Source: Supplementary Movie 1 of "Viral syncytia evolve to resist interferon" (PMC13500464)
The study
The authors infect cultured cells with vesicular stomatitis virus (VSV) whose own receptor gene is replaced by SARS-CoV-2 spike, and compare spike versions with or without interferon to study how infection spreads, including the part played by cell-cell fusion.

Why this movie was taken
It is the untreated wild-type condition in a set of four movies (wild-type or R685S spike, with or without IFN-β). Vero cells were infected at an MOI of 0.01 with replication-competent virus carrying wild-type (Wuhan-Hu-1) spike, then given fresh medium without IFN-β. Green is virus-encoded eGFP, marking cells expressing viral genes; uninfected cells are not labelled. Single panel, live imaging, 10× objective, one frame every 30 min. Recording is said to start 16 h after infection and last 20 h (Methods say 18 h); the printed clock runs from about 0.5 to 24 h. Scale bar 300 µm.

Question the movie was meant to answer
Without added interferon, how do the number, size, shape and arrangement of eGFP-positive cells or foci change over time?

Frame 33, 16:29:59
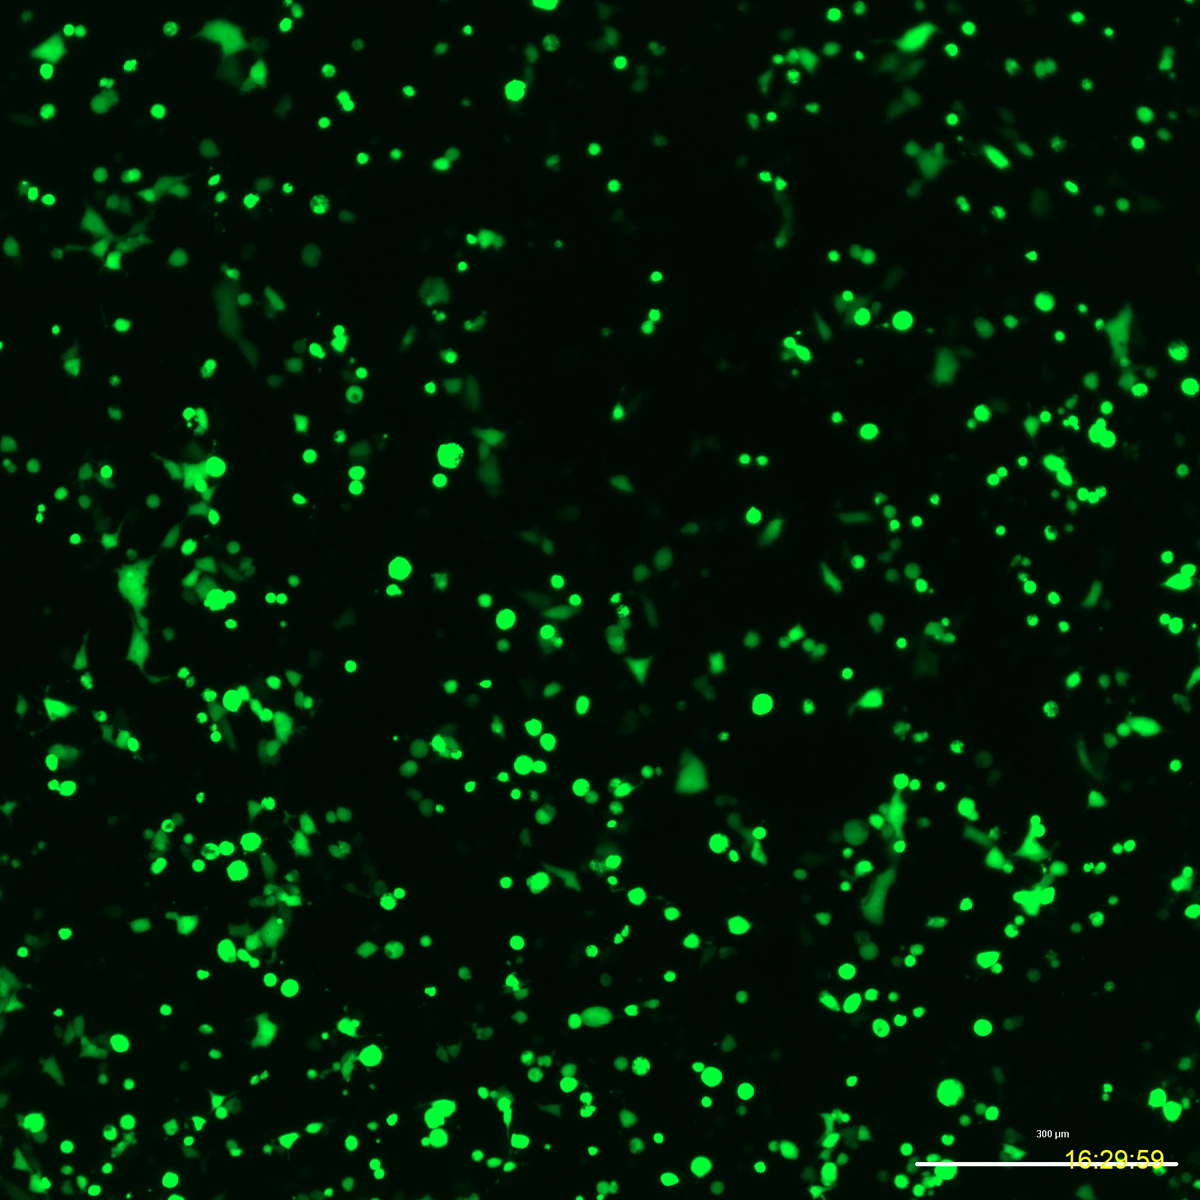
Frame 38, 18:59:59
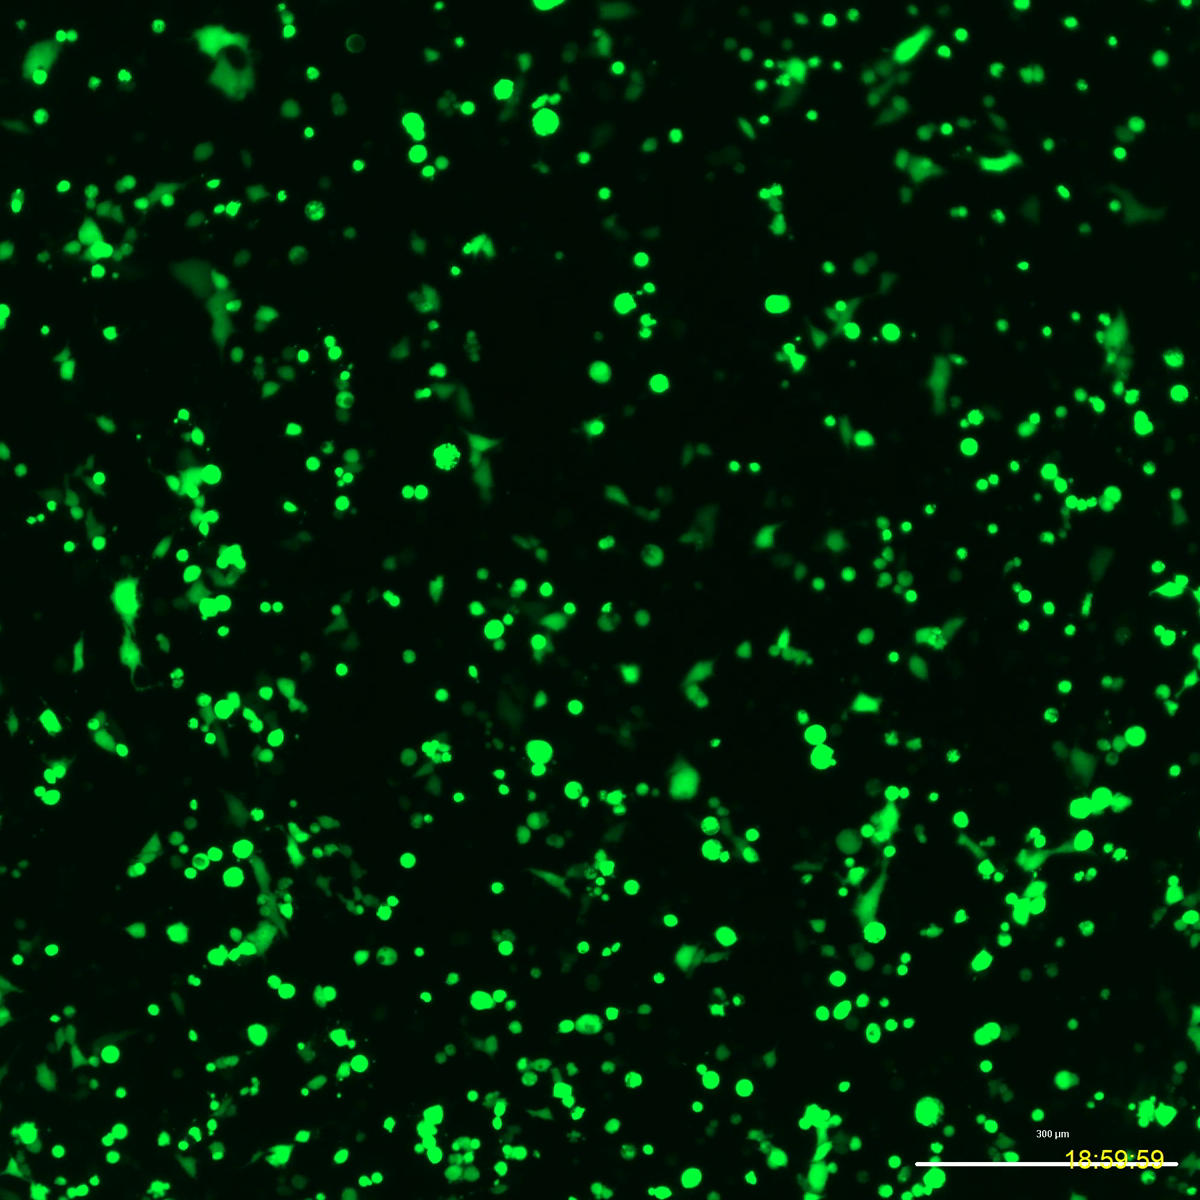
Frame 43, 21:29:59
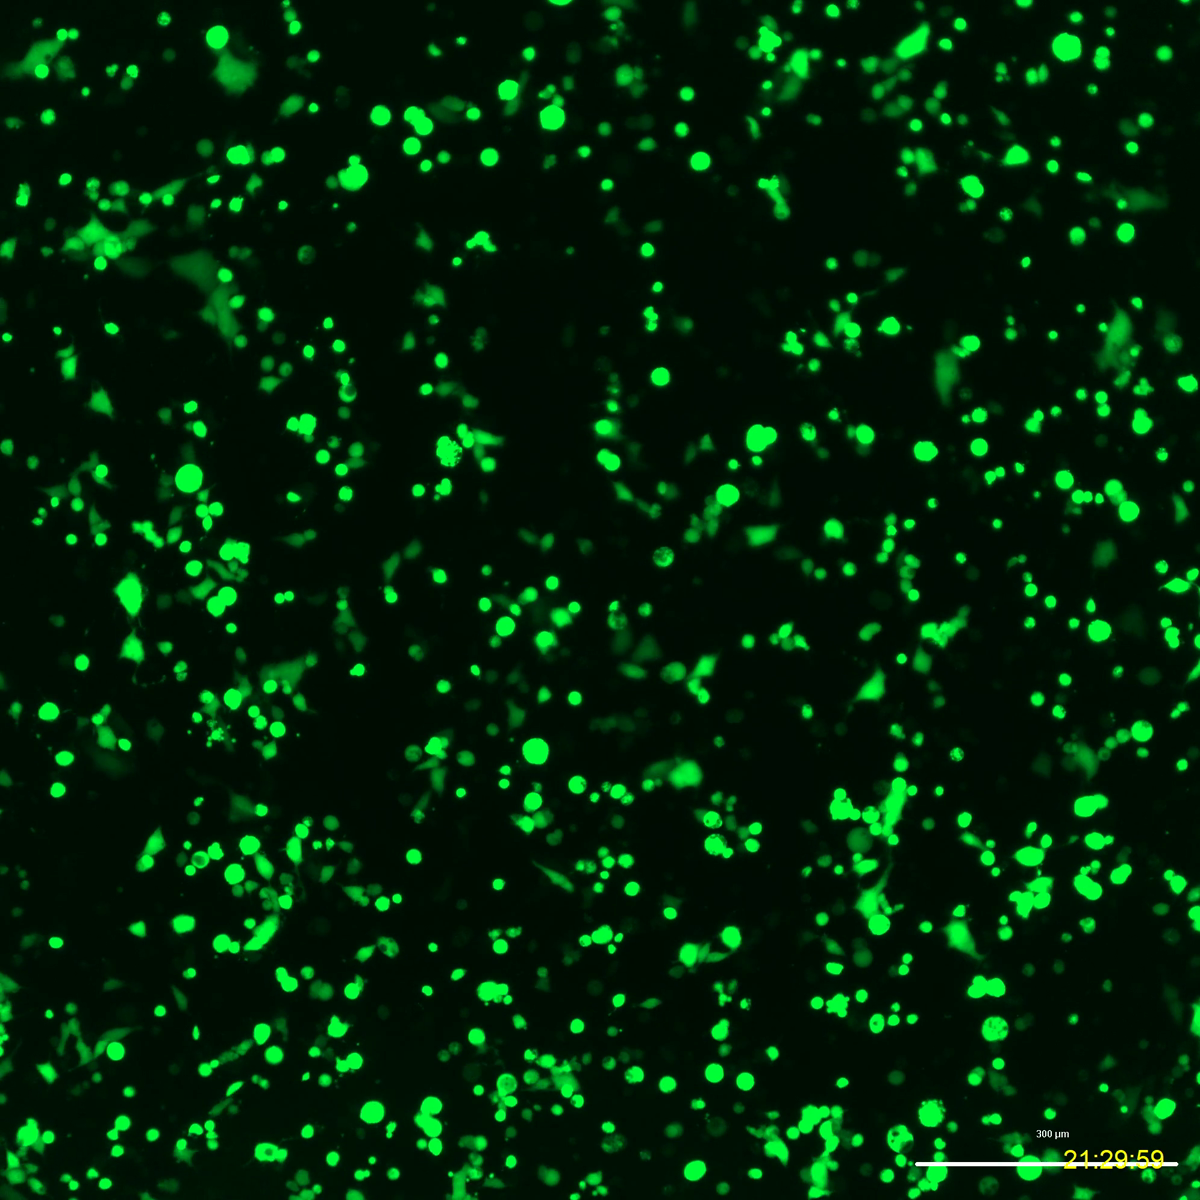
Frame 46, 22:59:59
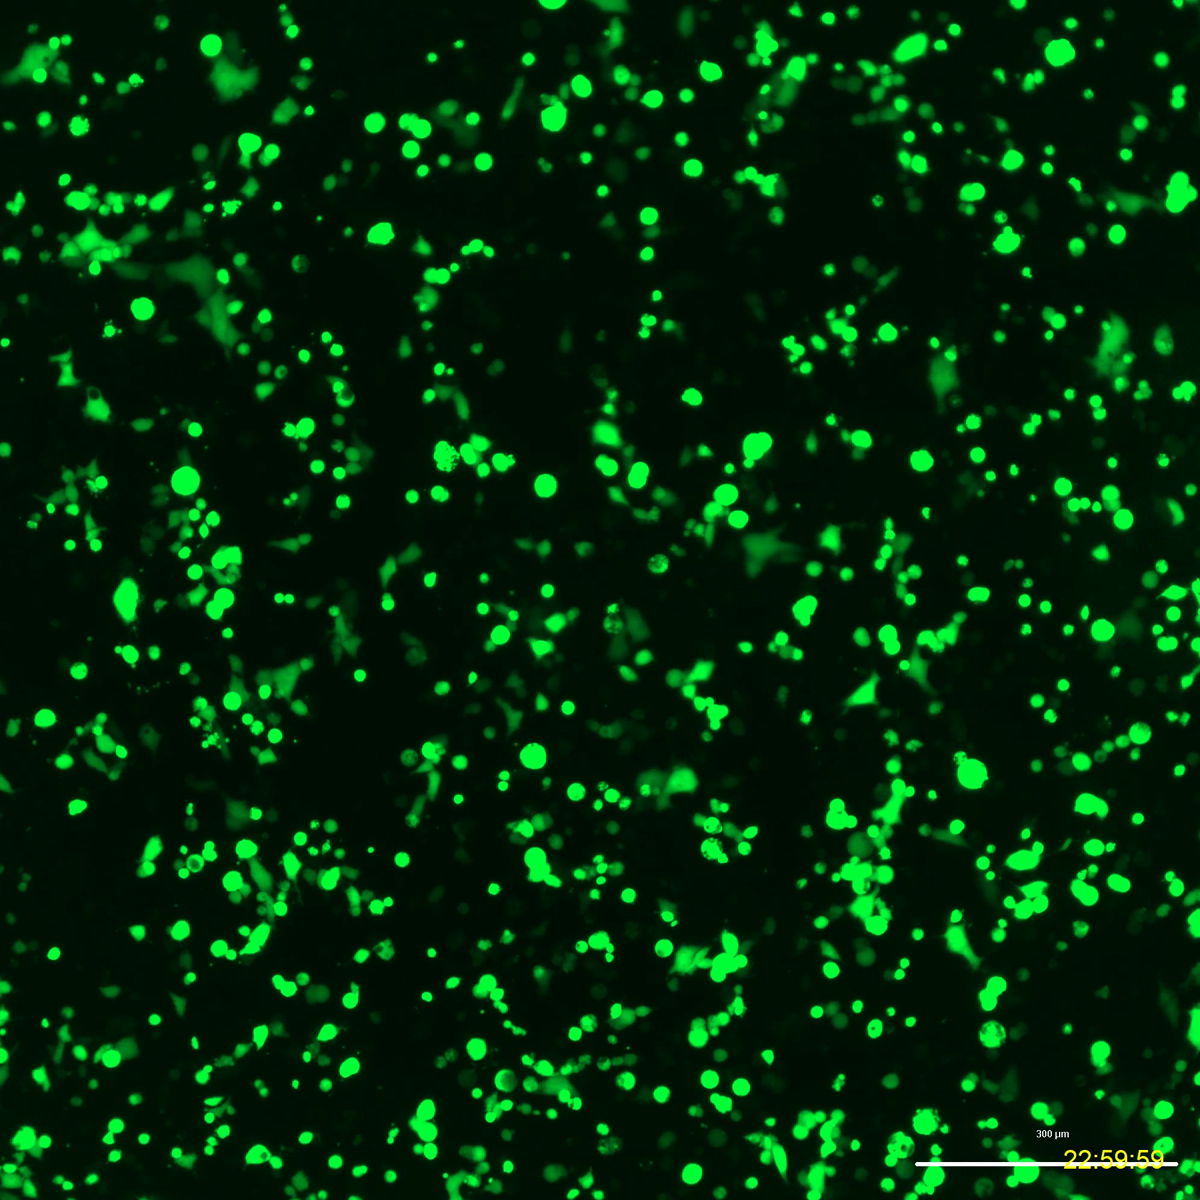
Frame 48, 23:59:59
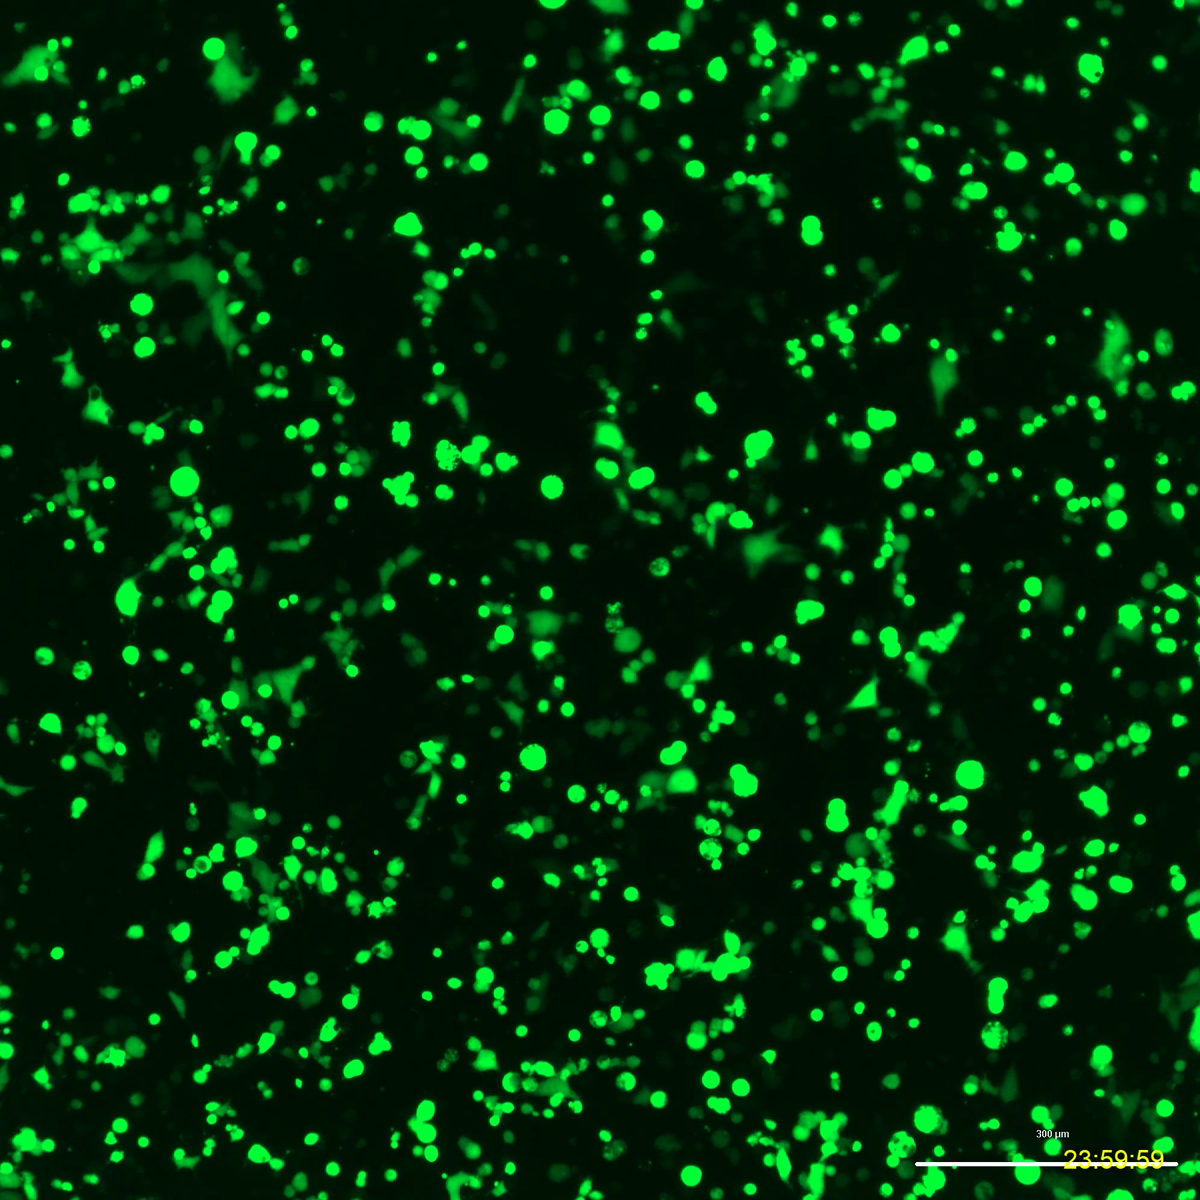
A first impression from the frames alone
Giant smooth infected balls accumulate late. The notes measured five to seven smooth balls of 26-33 µm per frame late in the movie, against 12-13 µm for ordinary round cells. One formed when a branched body and an attached ball became one oval and then a sphere. A sphere about 30 µm across has many times the volume of a 12 µm sphere, so simple rounding of one Vero cell is hard to accept unless the cell is polyploid or swollen. The balls may be rounded syncytia, a compact fusion product that a scorer looking for broad sheets would miss. Detached, such balls could also carry multi-cell cytoplasm to new places. Saturation and tight aggregates could enlarge the apparent size.

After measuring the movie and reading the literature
Some fused infected cells round into large balls
In cultures infected with virus carrying fusion-competent spike, several fused cells were seen to pull in or merge into smooth balls two to three times the width of ordinary round infected cells, while the same strict test found no ball that large with a mutant spike that fuses poorly.

Cells fused by a viral protein are usually pictured as flat sheets. In the wild-type movie some infected bodies are instead smooth balls. Most round bodies are 12-13 µm wide, but late frames hold on average 5.5 balls of 24 µm or more, up to about 33 µm. They become commoner late, though 9 of 36 tracks start in the first half. Changing the threshold moves the diameter by only about 3 µm, so display saturation does not create them.

What the balls contain cannot be tested here: nothing marks nuclei, membranes or death. The case for fusion rests on three things. First, formation was watched in seven events against 55 tracks: two spread bodies rounding in wild type, four in wild type plus interferon, and one merger of two spheres. Second, R685S spike, which fuses poorly, gave no ball of 24 µm by the strict test in 7,874 round object-frames; at equal object number the comparison is 7/152 against 0/163. Looser thresholds do find a few in R685S: 14 ball-frames against 212 at green >100. Third, the merged sphere has the diameter expected from adding the two volumes, within about 2% at two thresholds and about 6% at the third. I put rounded syncytia as the main source at about 80%. Some detected balls are angular or turn lumpy, so a share may be aggregates. The first reader's volume argument was overstated, because the 12 µm bodies are probably shrunken cells.

The second ball the first reader named did not form in place; it arrived between frames. Arrivals on dark ground start 15 of 36 wild-type tracks and 3 of 19 with interferon, but small bodies arrive too (49 of 485). I found no significant excess of new infection around arriving large bodies (p=0.25). Spread by drifting balls is therefore unproven, and the balls may be dying.

The paper reports that wild-type spike makes syncytia and R685S few and small ones. I found no mention of a round, loose form in the passages read; the main figures could not be seen, and Suppl. Figs 4 and 6 show none that I could see. Its >60 µm cutoff for syncytia would pass over a lone ball, a possible bias that a nuclear dye would settle. Death of spike syncytia (PMC8384103) and shedding of multinucleate measles-infected cells (PMC11998495) are known, so this is a new case of a known kind.

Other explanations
Single swollen or polyploid cell (about 6% as main cause): against it, none at 24 µm in R685S by the strict test, and formation from multi-lobed bodies in the watched cases. It may explain part of the 20-24 µm group, since R685S has 9 such tracks.
Compact aggregates of separate cells (about 12% as main cause): lumpy clumps exist (frames 37-42 near 225,550); the body at 1060,52 varies between smooth and lumpy, and a lumpy clump replaces the ball at 240,595. These two, and other tracks whose origin was not watched, could be aggregates. Against it for the watched cases: smooth edges and coalescence to one sphere.
Saturation or blur (about 2%): diameter moves about 3 µm between thresholds 100 and 200, and R685S has a similar saturated fraction. The one-frame 43 and 48 µm discs in WT+IFN may be blurred floating objects.
Drift or splicing: no identical frames; frame shift median 2-4 px, maximum 12 px, too small to explain appearance on dark ground.

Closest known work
Nearest opened: PMC13500464 (source, main passages read): same system and same spike dependence of syncytia. Left as new: the rounded form, its formation in view and its sudden arrival on dark ground.
PMC8384103 (opened in full): spike/ACE2 syncytia followed live, bubbling and rupturing by caspase-9/GSDME pyroptosis. Same: an end stage of spike syncytia. Differs: rupture instead of balls that persist for hours (up to 9 frames in WT, 15 in WT+IFN); HeLa/A549 co-culture, no VSV.
PMC11998495 (opened by keyword): measles-infected airway epithelium sheds multinucleate cells, cited as viable 48 h after leaving. Same: detachment of multinucleate infected cells. Differs: virus, polarized epithelium, nuclei and viability measured.
PMC12691665 (opened by keyword): VSV with Wuhan or furin-site-deleted spike; syncytial spread and a titre trade-off. The passages returned do not mention rounding or detachment.
PMC6070779, PMC6931088 (listings only, not opened): fusogenic oncolytic viruses.

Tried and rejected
Saturation as cause of size (rejected). Drift or splicing as cause of sudden appearance (rejected). 'Only late' (rejected). In-place formation of ball 2 (rejected). Seeding against random dark spots: 5 of 7 WT arrivals were at the 85th percentile or above, 2 were not, and the WT+IFN one was at the 14th; the random spots were not matched for local infection, and against small arriving bodies the difference was not significant. Not evidence for seeding, and too weak to rule it out.

